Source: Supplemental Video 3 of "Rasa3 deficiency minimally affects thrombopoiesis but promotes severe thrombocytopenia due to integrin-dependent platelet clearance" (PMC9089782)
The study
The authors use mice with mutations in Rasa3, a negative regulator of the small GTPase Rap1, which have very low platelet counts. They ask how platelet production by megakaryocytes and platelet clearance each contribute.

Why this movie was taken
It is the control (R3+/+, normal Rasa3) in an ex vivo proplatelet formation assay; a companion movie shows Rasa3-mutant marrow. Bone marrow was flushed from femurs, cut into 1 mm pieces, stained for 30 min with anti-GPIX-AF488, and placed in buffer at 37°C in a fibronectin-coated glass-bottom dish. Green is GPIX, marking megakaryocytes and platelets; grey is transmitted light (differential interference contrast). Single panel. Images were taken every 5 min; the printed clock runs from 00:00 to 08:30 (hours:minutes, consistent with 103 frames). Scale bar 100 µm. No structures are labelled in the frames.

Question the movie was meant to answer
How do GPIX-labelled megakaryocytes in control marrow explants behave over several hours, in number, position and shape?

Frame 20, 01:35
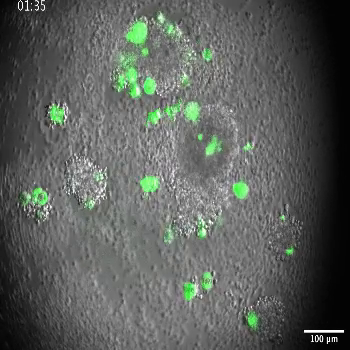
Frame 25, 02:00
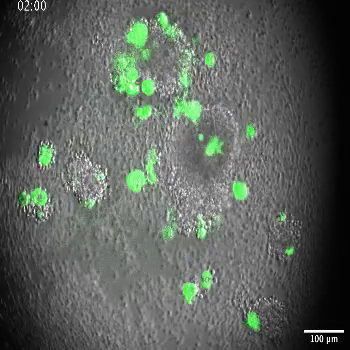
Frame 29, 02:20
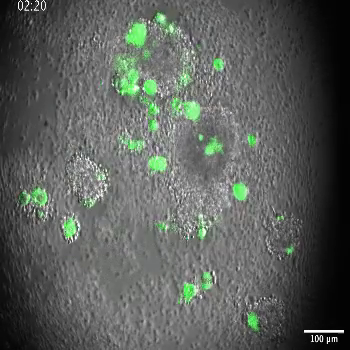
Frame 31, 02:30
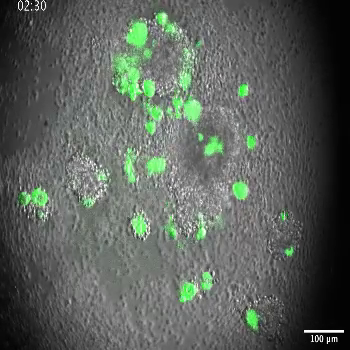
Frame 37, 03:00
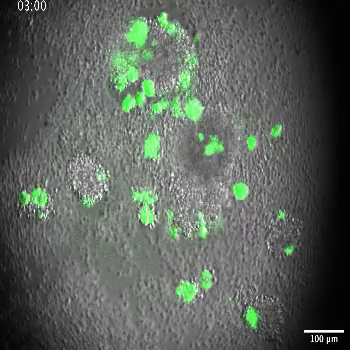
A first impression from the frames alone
A loose megakaryocyte shuttles along one narrow corridor for over four hours without being washed away. Seen: from 01:35 to about 06:15 the broad cell repeatedly moves up and down beside the explant. By eye from the contact sheets it covers roughly 160 µm along the flank but only about 50-60 µm sideways, and it keeps returning. Known: unconfined drift in an open dish should spread or carry a cell off. Inference: either an oscillating convection lane runs beside the explant, or an unlabelled elastic tether (stromal fibre, matrix, DNA strand or sub-resolution membrane process) holds the cell. Recurring sharp corners could be pulling points. A tether would make 'fluid transport' only half the explanation.

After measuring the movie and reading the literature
Loose marrow cells rock passively in the dish
A loose megakaryocyte beside a marrow piece does rock up and down for nearly five hours, but loose cells and clumps in the mutant movie rock along the same line in open areas, so passive motion of the dish or its fluid is a likelier cause than a hidden thread, although this was not tested directly.

Flushed marrow pieces shed loose megakaryocytes into the dish. The first reader noticed one that stayed in a narrow lane beside the largest piece and asked whether a local current or an invisible tether held it. The files contain no tracer beads, dish-motion record or fast imaging, so the cause can only be inferred.

For that one cell, the shuttling is real. From frame 19 (01:30) to frame 77 (06:20) it ranged 162 µm along the image's vertical and 67 µm across, and stayed closer to home than a walk with the same steps would (P = 0.001). An attached megakaryocyte in the same frames moved about 1 µm per frame.

Two parts fail. The cell was lost between frames 77 and 78; the cell seen next is smaller, and had entered the lane at frame 74. And the motion is not special to the lane. Linking every green object without hand-drawn boxes, 15 of 16 mobile tracks in the mutant movie lie within 30° of vertical, including a clump in open field. These tracks include repeats of the same bodies.

The control movie itself is less tidy. Only 5 of 10 mobile tracks (7 of 10 with a tighter gate) lie within 30° of vertical, barely different from frame-shuffled linking. Two on the right run obliquely, and three off-axis tracks come from the crowded upper cluster. My earlier 9-of-9 count came from tall selection boxes and should not be relied on. Neighbours also did not step together (r = 0.20, p = 0.21). A single rigid push of the whole field is therefore not shown, and flow steered by the pieces remains possible.

Passive motion still fits best: loose bodies move, attached ones do not, and the same direction recurs in another dish with another genotype. A tether private to one cell would not predict that, nor would a current made by this piece alone. Whether the driver is mechanical handling in the incubator microscope or dish-wide convection is untested. Why the cell returned to a mean position is also unexplained, and a strand thinner than one 2.5 µm pixel cannot be ruled out.

The paper plots release counts and proplatelet fractions. Figure 2A shows one outlined mutant piece in different places at three times, without comment. Free floating of unattached cells during imaging is known. What remains is a caution for these two movies: bodies enter and leave the field passively, which could affect counts of released cells. I rate it an assay artefact of low interest.

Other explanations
1. Flow steered by the explants (the first reader's convection lane): about 15%. For: main-movie tracks differ in axis between regions, near vertical in the corridor and oblique on the right; corridor grey texture changes most (0.19-0.30 against 0.59-0.77 in a quiet patch). Against: similar or larger vertical shuttling away from any flank in Video 4. May coexist with the best explanation.
2. Private elastic tether: about 8%. For: bounded return (P = 0.001), near-fixed mean in frames 38-77, sudden loss at frame 78. Against: other bodies shuttle on the same axis in another movie; a second cell takes over the lane; no strand visible, but a thin strand would be missed at 2.5 µm/px. Not excluded.
3. Active migration: about 2%. Against: at least 22 µm/min with reversals, and similar motion in a whole multicellular clump.
4. Image registration error: excluded for the checked references; attached cells stay within about 1 µm RMS per frame.
5. Different cells seen in turn: true at frames 74-79; less likely for frames 19-77, not formally excluded.

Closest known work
Nearest: PMC6706139 (opened by passages): suspension cells float freely through the dish during live imaging unless held under an agarose pad. Same: passive motion of unattached cells. Left over here: bounded shuttling with a preferred axis in marrow explant dishes, a detail of the assay, not new biology.
PMC4072513 (opened by passages): Rasa3-mutant marrow explants; measures distance and velocity of released megakaryocytes. Same assay type; no shuttling described in the passages read.
PMC11355451 (opened by passages): stage relocation causes whole-image jitter and drift. Differs: attached cells here stay still.
PMC7644619 (not opened, seen): laser-driven thermal convection moves beads and Jurkat cells.
Ten searches (32 and those within) match titles and abstracts only, so absence is weak evidence.

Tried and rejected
- Hand-drawn selection boxes biased the axis result; repeated without boxes, which kept it in Video 4 but weakened it in the main movie to 5-7 of 10 tracks.
- Frame-shuffled linking as a null: few mobile tracks (main 9, y exceeds x in 5; Video 4 only 3, 2 of 3). In the main movie this is hardly different from the real 6 of 10, so the main movie alone does not establish a field-wide axis.
- Synchrony: y steps against lower cluster r = 0.20, p = 0.21, n = 39; against Video 4 bodies r = 0.17 and 0.16, simultaneity of recording unknown.
- Duplicated frames: none; minimum mean difference 9.7 grey levels.
- Grey-texture streaking: 2.91 in corridor, 2.86 in calm patch; uninformative.
- DIC-to-green offset: by eye only, none consistent; motion during exposure not shown.
- Two control references failed (NaN; no component).
- Unlabelled debris was not tracked individually; only texture correlation was possible at 5-min spacing.
- Sharp corners as pulling points: not measured; angular outlines also occur in Video 4.

